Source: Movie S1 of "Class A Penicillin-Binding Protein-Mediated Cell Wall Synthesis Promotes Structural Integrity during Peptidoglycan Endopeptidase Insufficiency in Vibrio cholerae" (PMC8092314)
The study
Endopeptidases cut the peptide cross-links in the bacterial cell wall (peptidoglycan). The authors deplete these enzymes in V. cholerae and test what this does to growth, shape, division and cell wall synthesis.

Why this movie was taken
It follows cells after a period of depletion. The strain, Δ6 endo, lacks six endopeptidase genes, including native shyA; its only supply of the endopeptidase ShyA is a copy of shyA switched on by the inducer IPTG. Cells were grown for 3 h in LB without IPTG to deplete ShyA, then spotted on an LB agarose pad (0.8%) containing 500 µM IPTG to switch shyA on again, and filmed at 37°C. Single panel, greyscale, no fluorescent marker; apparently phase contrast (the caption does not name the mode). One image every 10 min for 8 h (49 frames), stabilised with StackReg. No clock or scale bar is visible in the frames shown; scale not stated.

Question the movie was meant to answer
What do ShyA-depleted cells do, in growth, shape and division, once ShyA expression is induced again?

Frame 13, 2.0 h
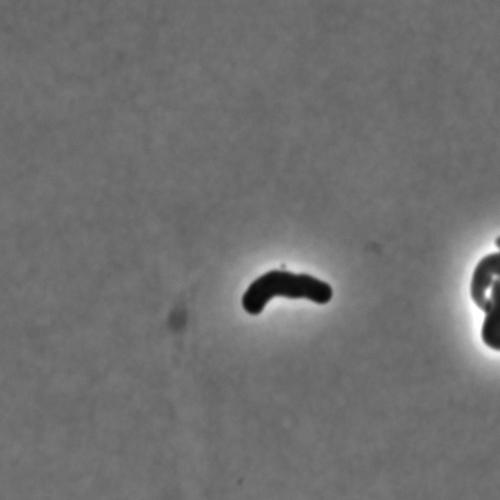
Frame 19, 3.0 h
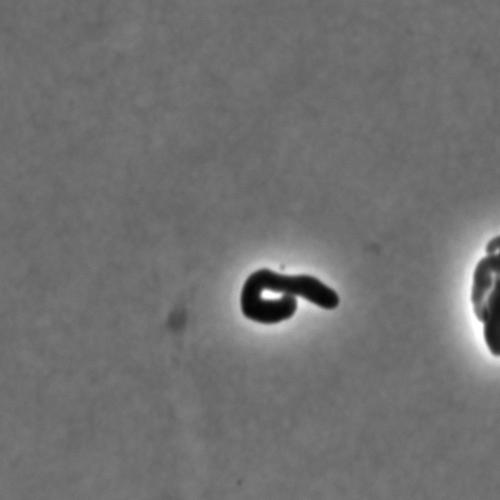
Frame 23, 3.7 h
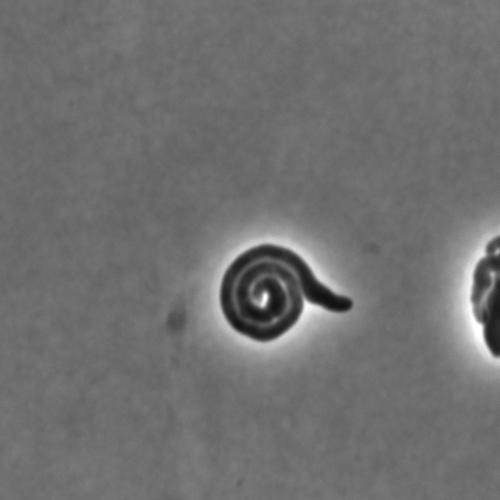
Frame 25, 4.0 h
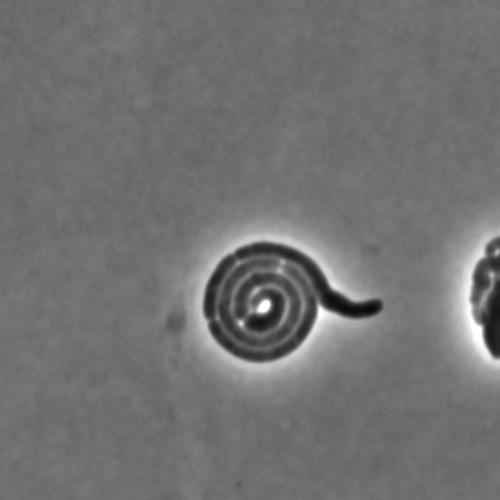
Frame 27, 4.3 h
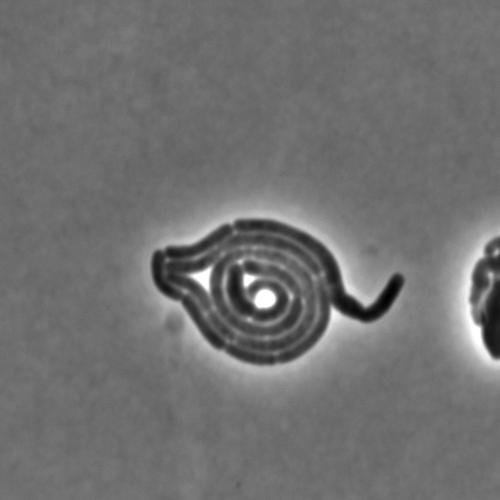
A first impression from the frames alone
The explosive elongation may be largely a change of shape: wall area outruns volume as a wide cell is redrawn into a narrow filament. Seen: contour length rises several-fold between 2.7 and 3.7 h while width drops by roughly a third. Inference from eye estimates treating the cell as a cylinder: volume would only about double, whereas wall area would rise roughly 2.5-fold. Volume growth could therefore be ordinary, with the unusual event being wall area made faster than volume until the surface-to-volume ratio is restored. This is an alternative to a threshold that unleashes growth as such. In surface-to-volume models from other bacteria, a rise in wall synthesis rate predicts such thinning.

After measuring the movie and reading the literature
Recovering Vibrio cell narrows as its length quadruples
In the one swollen Vibrio cell that could be measured after its wall-cutting enzyme was switched back on, length rose fourfold and width fell by about a third within an hour, so surface outgrew volume, although volume growth also sped up.

First the limits. One cell could be measured. The movie has no uninduced control, no scale, no cell height and no label for wall or protein, and the other two movies cannot test the claim. Cause and mechanism are therefore untested.

A Vibrio cholerae cell deprived of its last major endopeptidase grows wide and does not divide. Here ShyA is induced again. For about 2.5 h the cell swells slowly; then it surges and winds into a coil. The first reader proposed that the surge is largely a change of shape.

The observation holds in 1 of 1 measurable cell. Between frames 17 and 23 the midline lengthens from about 117 to 460 px, while an arm touching nothing narrows by about 35%. As a cylinder, surface rises 2.1- to 2.7-fold and volume 1.24- to 2.0-fold, depending on how the bright lines between turns are counted. Under every rule surface outruns volume, and narrowing accounts for about half to five-sixths of the lengthening. The surface-to-volume ratio falls until frame 14 and turns up at frames 16-17, as the surge starts.

The interpretation holds only in part. Volume growth is not steady underneath. From frames 14-17 to 17-20, where strands hardly touch, its rate rises about 3-fold, much like that of length. Against the whole earlier period, length accelerates more (about 9-fold against 3.4-4.3-fold). Nor is the surface growth unusual: it is slower in the surge (0.76-1.00 per h) than the footprint growth in the next hour (1.34 per h). Growth resumes and shape changes together, with volume lagging. Volume is the least certain number; inside the coil its rate varies widely with the rule (0.02 to 0.86 per h, frames 20-23).

What supplies the area is not shown. Faster synthesis would do it. So might wall stored during depletion, since the paper's cultures carry 2.3- to 3.6-fold normal peptidoglycan per OD. That is a compatible size, not a test.

A second cell, cut by the frame edge, also puts out narrower arms, but cannot be counted.

The paper cites the movie for recovery and colony formation. I found no time course of dimensions in its figures 1-5, S1, S2 and S5 or in the text read; S3 and S4 were not opened and concern other experiments. The nearest result is in E. coli: induced MepS causes a 5-10 min burst of elongation and surface growth. What remains new is a slower, roughly hour-long version in one widened V. cholerae cell.

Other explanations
1. General exit from slow growth on the pad, shape change following. For: volume accelerates about 3-fold at the same time; the second cell starts earlier. Against: at fixed shape S and V would rise together; cells outgrowing from stationary phase, V. cholerae included, first lose S/V (PMC8009875). Sole cause 15%; contributor likely.
2. Higher wall synthesis rate (first reader's wording). For: published S/V models; more wall synthesis by WigR narrows V. cholerae. Against: synthesis not measured; existing wall might serve. Cannot tell.
3. Optics: halos and touching strands reduce apparent width. For: volume result depends on rule (1.24-2.0-fold). Against: the isolated arm narrows by the same third, and even the upper-bound volume rises less than surface. 5-10%.
4. Non-circular founder under agarose. Not testable in phase; 10% that it changes the conclusion.
5. Division block alone: gives length, not narrowing. Rejected as sole cause.

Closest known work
Nearest: PMC10350831 (opened). E. coli, strong MepS endopeptidase induction on agarose: 5-10 min burst of elongation and surface growth, with volume, mass, surface, width and surface-to-mass plotted, independent of wall insertion. Same: endopeptidase induction raises surface and elongation rates. Differs: normal-width cells and a brief burst, many cells, controls. Left as new: only the roughly hour-long time course in one depletion-widened V. cholerae cell.
PMC8009875 (opened): S/V framework, with V. cholerae data. Differs: no endopeptidase depletion and recovery in the passages read.
PMC10602287 (opened): V. cholerae spheroplasts recover by elongation and branches of normal diameter, needing PBP2. Differs: no endopeptidase switch.
PMC13293342 (opened): shyA mutants wider in salt-free medium, rescued by shyA. Differs: no re-induction kinetics in the passages read.
PMC6381278, PMC4401780 (opened by term search only): nothing relevant returned. PMC6742476: abstract only.

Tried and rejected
Claim that volume growth stayed ordinary: rejected by the rates. My first 13-fold versus 2-6-fold contrast: depends on the frames 1-17 baseline; against frames 14-17 the factors are similar at onset. Volume rise of 1.24-1.3-fold alone: lower bound from underfilled coil. Ridge-skeleton lengths, frame-25 trace, pitch at frames 21-22 (few profiles) and footprints from frame 30 on: discarded. MreB movies as controls: unsuitable.

